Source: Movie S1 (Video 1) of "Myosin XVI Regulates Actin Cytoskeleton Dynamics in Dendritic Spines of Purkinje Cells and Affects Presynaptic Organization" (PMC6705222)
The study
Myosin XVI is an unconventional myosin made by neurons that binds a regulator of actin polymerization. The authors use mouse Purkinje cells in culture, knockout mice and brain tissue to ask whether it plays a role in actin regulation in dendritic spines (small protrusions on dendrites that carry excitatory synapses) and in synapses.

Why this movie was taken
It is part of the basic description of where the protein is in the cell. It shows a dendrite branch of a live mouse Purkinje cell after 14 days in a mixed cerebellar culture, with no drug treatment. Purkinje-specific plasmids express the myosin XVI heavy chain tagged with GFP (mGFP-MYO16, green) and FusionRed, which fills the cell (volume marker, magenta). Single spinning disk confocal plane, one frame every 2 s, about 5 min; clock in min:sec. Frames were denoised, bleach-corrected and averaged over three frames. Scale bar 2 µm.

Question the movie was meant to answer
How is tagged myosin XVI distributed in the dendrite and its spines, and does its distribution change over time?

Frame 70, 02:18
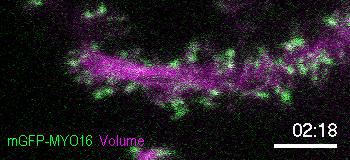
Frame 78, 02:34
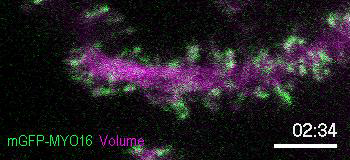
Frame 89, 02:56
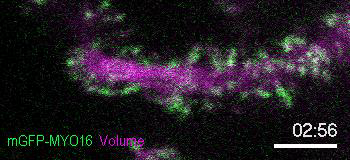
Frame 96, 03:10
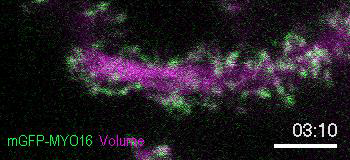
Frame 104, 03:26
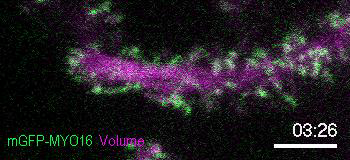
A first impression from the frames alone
A myosin-bearing protrusion appears at a previously empty site, first as a spot and then as a thin process. Seen: in the frames from 00:00 to 02:06 this site has no distinct mGFP-MYO16 pool; the nearest spot belongs to its neighbour. A faint spot is there by about 02:14 and clear by 02:30 to 02:38. It becomes a thin process pointing away from the shaft by about 03:04 to 03:12, and returns in nearly the same place to 04:54 with dim intervals. The notes call it an existing process from 03:58, but tracing back suggests an earlier onset within the movie. Inference: it could be a new protrusion receiving myosin XVI early, or a dark spine recruiting it. Tilt into the single plane is the main alternative. A real onset would say whether the myosin arrives before or after the protrusion extends.

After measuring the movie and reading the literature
A dim spine brightens; it was already there
A spine that seems to appear and gain myosin XVI halfway through the movie already shows faint fill and faint myosin in the first frames, and later both colours brighten together, as at the other sites in this movie where a spine seems to appear.

What cannot be tested comes first. No z-stack or unprocessed data exist, so whether this spine tilted, moved or swelled is untested, and the order of fill and myosin within a few seconds is unreadable.

The finding proposes that a myosin XVI-bearing protrusion is born at an empty place. For this one spine, the brightening is real but the place was not empty. mGFP-MYO16 at the spot near (326,73) rises about four-fold from the first 90 s to about 2:40-3:50, while empty boxes stay flat and drift is negligible. The spot is distinct by about 2:12 and the thin extension by about 2:50-3:15, close to the reader's times.

The reader named a refutation test: FusionRed showing the protrusion from the start. It does. In frames 1-12 both colours have a local maximum at (329,82), 12 and 11 SD over empty positions. Against all places equally far from the bright outline it ranks at percentile 99.6 in red and 98.0 in green, and the fill is over the null in eight of eight early windows.

Later, fill and myosin rise together: half-rise at frames 64 and 65 in the spot, 91 and 87 in the thin part; detrended correlation peaks at zero lag. Across the movie, fill rises at 13 of 13 strong appearing sites and falls at 9 of 9 vanishing ones. Brightening of a site is thus normally shared by the fill.

Some results oppose a simple focus change. Green rises more than red. That also happens at 10 of the other 12 appearing sites, but they were selected on green, and a general curve of ratio against fill brightness is flat, so haze does not account for it. The tip also retreats briefly near frames 81-88, so shape changes. Some real myosin uptake into an existing spine remains possible, at about 18%. A neighbour fades in the same period, though both are seen side by side.

The committed reading is an existing dim spine that moved into the plane and changed shape (inferred, 75%). Birth of a protrusion is about 4%. One other site did start without detectable signal, so I do not claim that births never occur here.

The source paper already says that MYO16 is in essentially all spines and that its clusters change shape like F-actin. Figure 2C is one frame of this branch; Figures 3 and 6 concern GFP-actin. The nearest study of arrival before protrusion used F-tractin against a cytosolic reference in hippocampal neurons. Nothing new is established.

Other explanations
1. Pre-existing spine that also takes up myosin XVI beyond its volume gain: about 18%. For: ratio rises about 1.8-fold; the flat ratio curve. Against: myosin was already present, fill rises 2.5-fold at the same time, 10 of 12 other appearing sites do the same (selected on green); S2 F-tractin/fill has the same direction at its 3 appearing sites (median 1.27 to 1.73).
2. Truly new protrusion, or a new one growing beside the old dim one: about 4%. For: the thin extension regrows after frame 88. Against: fill at the site from frame 1.
3. The neighbour at (331,62) swung into the site as sole cause: about 3%. For: its green falls 138 to 37 and red 85 to 39 as the site rises, and total red in a box over both is nearly constant (39.0 to 35.7). Against: both are seen side by side in frames 67-84.
4. Noise, drift, bleach correction or display: under 1%; empty boxes flat, neighbours go in opposite directions.

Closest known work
PMC6705222 (opened; nearest): same movie, reports shape-changing MYO16 clusters in spines; does not follow this spine or test arrival order. PMC4381785 (opened): hippocampal neurons, F-tractin patches relative to a cytosolic reference precede 89% +/- 6% of filopodia; same type of question, other protein and cell. PMC7464383 (opened, passages): MYO16 review, cites the source for spine localization. PMC12546079 (opened, passages): Purkinje spine review, nothing on MYO16 arrival in what I read. PMC5651867, PMC11527427 (abstract openings only): myosin X and filopodia. Left as new: only that one dim spine's myosin/fill ratio rose in one movie, in step with other sites; nothing established.

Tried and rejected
Streak spine at (286,95) as the site: present from frame 1, so not it. Green-only fold change as evidence of recruitment: ignores fill. Lags under about 6 s: hidden by rolling averaging and codec. Out-of-focus fill as the full explanation of the ratio rise: flat general curve, not supported. Using the appearing sites as an unbiased ratio control: they were chosen on green change. Constant tip position: approximate, threshold-based, with a dip at frames 81-88.
Not all appearing sites began with signal: (208,105) was at 1.0 SD red and 1.9 SD green in frames 1-12, so a truly empty start does occur elsewhere in this movie; this report makes no claim about that site.

